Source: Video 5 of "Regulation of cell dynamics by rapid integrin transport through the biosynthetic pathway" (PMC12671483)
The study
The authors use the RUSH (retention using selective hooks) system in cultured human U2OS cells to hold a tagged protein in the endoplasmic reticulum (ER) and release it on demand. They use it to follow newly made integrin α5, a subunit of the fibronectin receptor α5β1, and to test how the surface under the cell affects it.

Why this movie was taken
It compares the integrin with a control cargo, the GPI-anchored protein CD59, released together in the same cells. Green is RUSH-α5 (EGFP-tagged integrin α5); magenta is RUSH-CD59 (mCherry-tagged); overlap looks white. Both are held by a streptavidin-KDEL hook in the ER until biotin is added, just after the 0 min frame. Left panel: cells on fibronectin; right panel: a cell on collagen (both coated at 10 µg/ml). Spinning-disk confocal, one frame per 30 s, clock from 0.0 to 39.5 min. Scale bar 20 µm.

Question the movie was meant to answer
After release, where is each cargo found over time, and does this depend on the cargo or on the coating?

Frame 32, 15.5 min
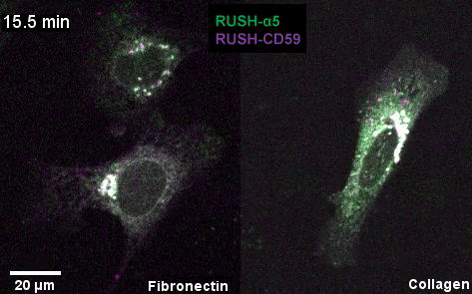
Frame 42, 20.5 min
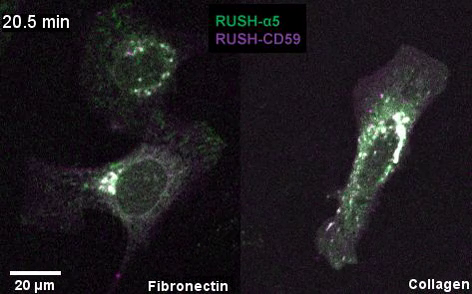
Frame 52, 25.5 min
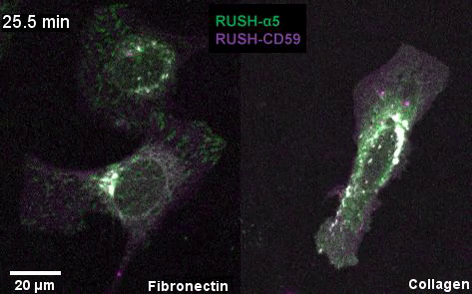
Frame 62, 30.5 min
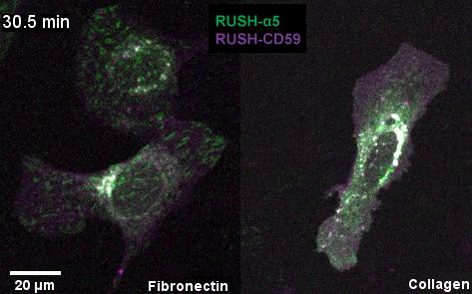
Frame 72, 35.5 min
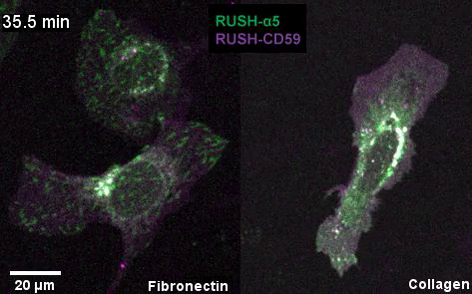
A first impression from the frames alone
Α5 builds up at the base while the Golgi hardly loses α5: possible local, Golgi-bypassing supply from peripheral ER. Frames: α5 specks appear in the protrusion across the nucleus from the Golgi at about 15.5-18 min and strengthen into streaks, while the Golgi cluster stays α5-bright to the end and loses mainly CD59. ER already extended into the protrusions at 0 min, and no obvious stream of α5 carriers links the Golgi to the streaks. Known: some membrane proteins reach the surface from the ER without crossing a central Golgi. Inference: some α5 on fibronectin may leave peripheral ER locally while CD59 takes the Golgi route. The simpler reading is continued Golgi refilling from a large ER store, with carriers too fast or dim for 30 s frames; bright Golgi α5 may also be display-saturated. The notes assume one shared Golgi route, which the frames do not prove for the adhesion pool.

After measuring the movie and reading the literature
New integrin reaching the base without the Golgi?
A freshly released adhesion receptor builds up under two cells while their Golgi keeps much of it, but this movie cannot show which route it took; the source paper itself reports a small early Golgi-skipping fraction and finds that most later delivery needs the Golgi.

The test that would settle the route, blocking or bleaching the Golgi while watching α5 and CD59, cannot be run on this movie. What follows separates what is seen from what is inferred.

Seen: α5 gathers at the base and becomes streaky in 2 of 2 fibronectin cells. In the lower cell it rises three- to four-fold, with half-rises at 20 and 26 min. In 3 of 3 cells the Golgi keeps α5 better than CD59. Two of these have clipped green pixels, which hide loss. In the unclipped top cell α5 falls 13% and CD59 21%, so the effect is modest, and clipping is not its whole cause. The collagen cell, which lacks streaks, also keeps α5 in its Golgi, so retention does not point to a separate supply for adhesions.

Two findings weaken the timing argument. The fibronectin panel changes abruptly between 13.0 and 13.5 min while the collagen panel does not; I infer a refocus. It comes just before the specks were first noticed. CD59, the assumed Golgi cargo, at first seemed to arrive earlier than α5 in 4 of 4 regions, but most of that is the step: measured after it, half-rises differ by 0 to 2.5 min. Some measurements lean the other way: α5 texture rose before CD59 texture in 2 of 3 regions, and colour-difference texture in the right protrusion began at 12.5 min, before the step. There is no consistent α5 lead, but equal timing does not exclude two routes. α5 extensions leave the lower cell's Golgi late on; none was followed to a streak.

The build-up is clear in 2 of 3 other fibronectin movies (Videos 4, 10) and weak in Video 9; none tests the route.

The source paper already asked this question. It reports a small, early, Golgi-bypassing α5 fraction: Golgicide A spares the rise at 15 min and blocks most at 25 min; high-mannose α5 is found at the surface; losing the SDA motif delays arrival; early surface delivery needs adhesion. GRASP evidence is thinner: one silencing experiment and no direct binding. Post-Golgi carriers are also known to deliver CD59 beside focal adhesions, so local delivery alone does not show bypass.

I conclude that the later streaks are mostly Golgi-routed α5 trapped by fibronectin (about 75%, inferred, leaning on the paper's Golgicide data). A minor early bypass is plausible but not shown here. Nothing biologically new remains; what is added is a caution about the step and clipping in Video 5.

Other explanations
1) Local bypass supplies a small early part (to about 15 min). FOR: Golgicide-insensitive 15 min rise, high-mannose surface α5, early puncta, ΔSDA delay; early surface α5 absent in suspension cells (p=0.0077). AGAINST or unresolved here: no consistent α5 lead, and the step at 13.5 min covers the window. Minor fraction plausible, about 60%; not shown by this movie.

2) Bypass supplies most 20-40 min streaks. FOR: Golgi α5 falls little, even in the unclipped top cell (-13%). AGAINST: Golgicide A at 25 min, same retention on collagen. About 5%.

3) Refocus creates the apparent onset. FOR: abrupt change in the fibronectin panel only. AGAINST: right-protrusion signal and colour-difference texture began to rise at 12-13 min, before the step, and the rise lasts 25 min. Distorts timing (about 70%); does not create the build-up.

4) α5 already on the surface before biotin gathers into adhesions. FOR: edge α5 before biotin in Video 9. AGAINST: little protrusion signal in the first 10 min here; surface α5 rises by flow cytometry. About 10%.

5) Delivery elsewhere, then diffusion and capture. FOR: authors cannot exclude it. AGAINST: early pHluorin exocytosis spots lie nearer adhesions than random (336 against 116 spots, one experiment). Contributor, about 40%.

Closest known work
Nearest, opened: PMC12671483 (source). Same cells, cargo, coating and hypothesis, tested with Golgicide A, high-mannose probes, GRASP silencing and ΔSDA; it limits bypass to a small early fraction. Left as new here: only the Video 5 cautions (step at 13.5 min, green clipping) and Golgi retention numbers for 3 cells; no new biology.
PMC6605799 (opened): CD59 and other RUSH cargoes travel in mostly RAB6-positive post-Golgi carriers to hotspots beside focal adhesions; local delivery need not mean bypass. Integrin was not the cargo in the passages read.
PMC5077297 (opened): core-glycosylated neuronal surface proteins despite brefeldin A; general precedent.
PMC4434815 (listing only): dGRASP and αPS2 integrin exit from ER in Drosophila muscle.
Schotman et al. 2009, Drosophila αPS1 bypass: known only through the source paper's citation; not found in the search.

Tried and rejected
Timing of α5 against CD59 as a route test: first gave CD59 ahead in 4 of 4 regions; re-baselined after the step the difference shrinks to 0-2.5 min, so I now claim only 'no consistent α5 lead'. Clipping as the whole cause of Golgi α5 retention: rejected, since the unclipped top cell shows a smaller version. Mass balance: in-plane totals not conserved. CD59 texture: contaminated by green. Max-minus-median carrier maps: no resolvable Golgi-to-streak tracks at 30 s. Fixed boxes in Video 9: nearly flat. Not possible here: Golgi block, photobleaching, Endo H.

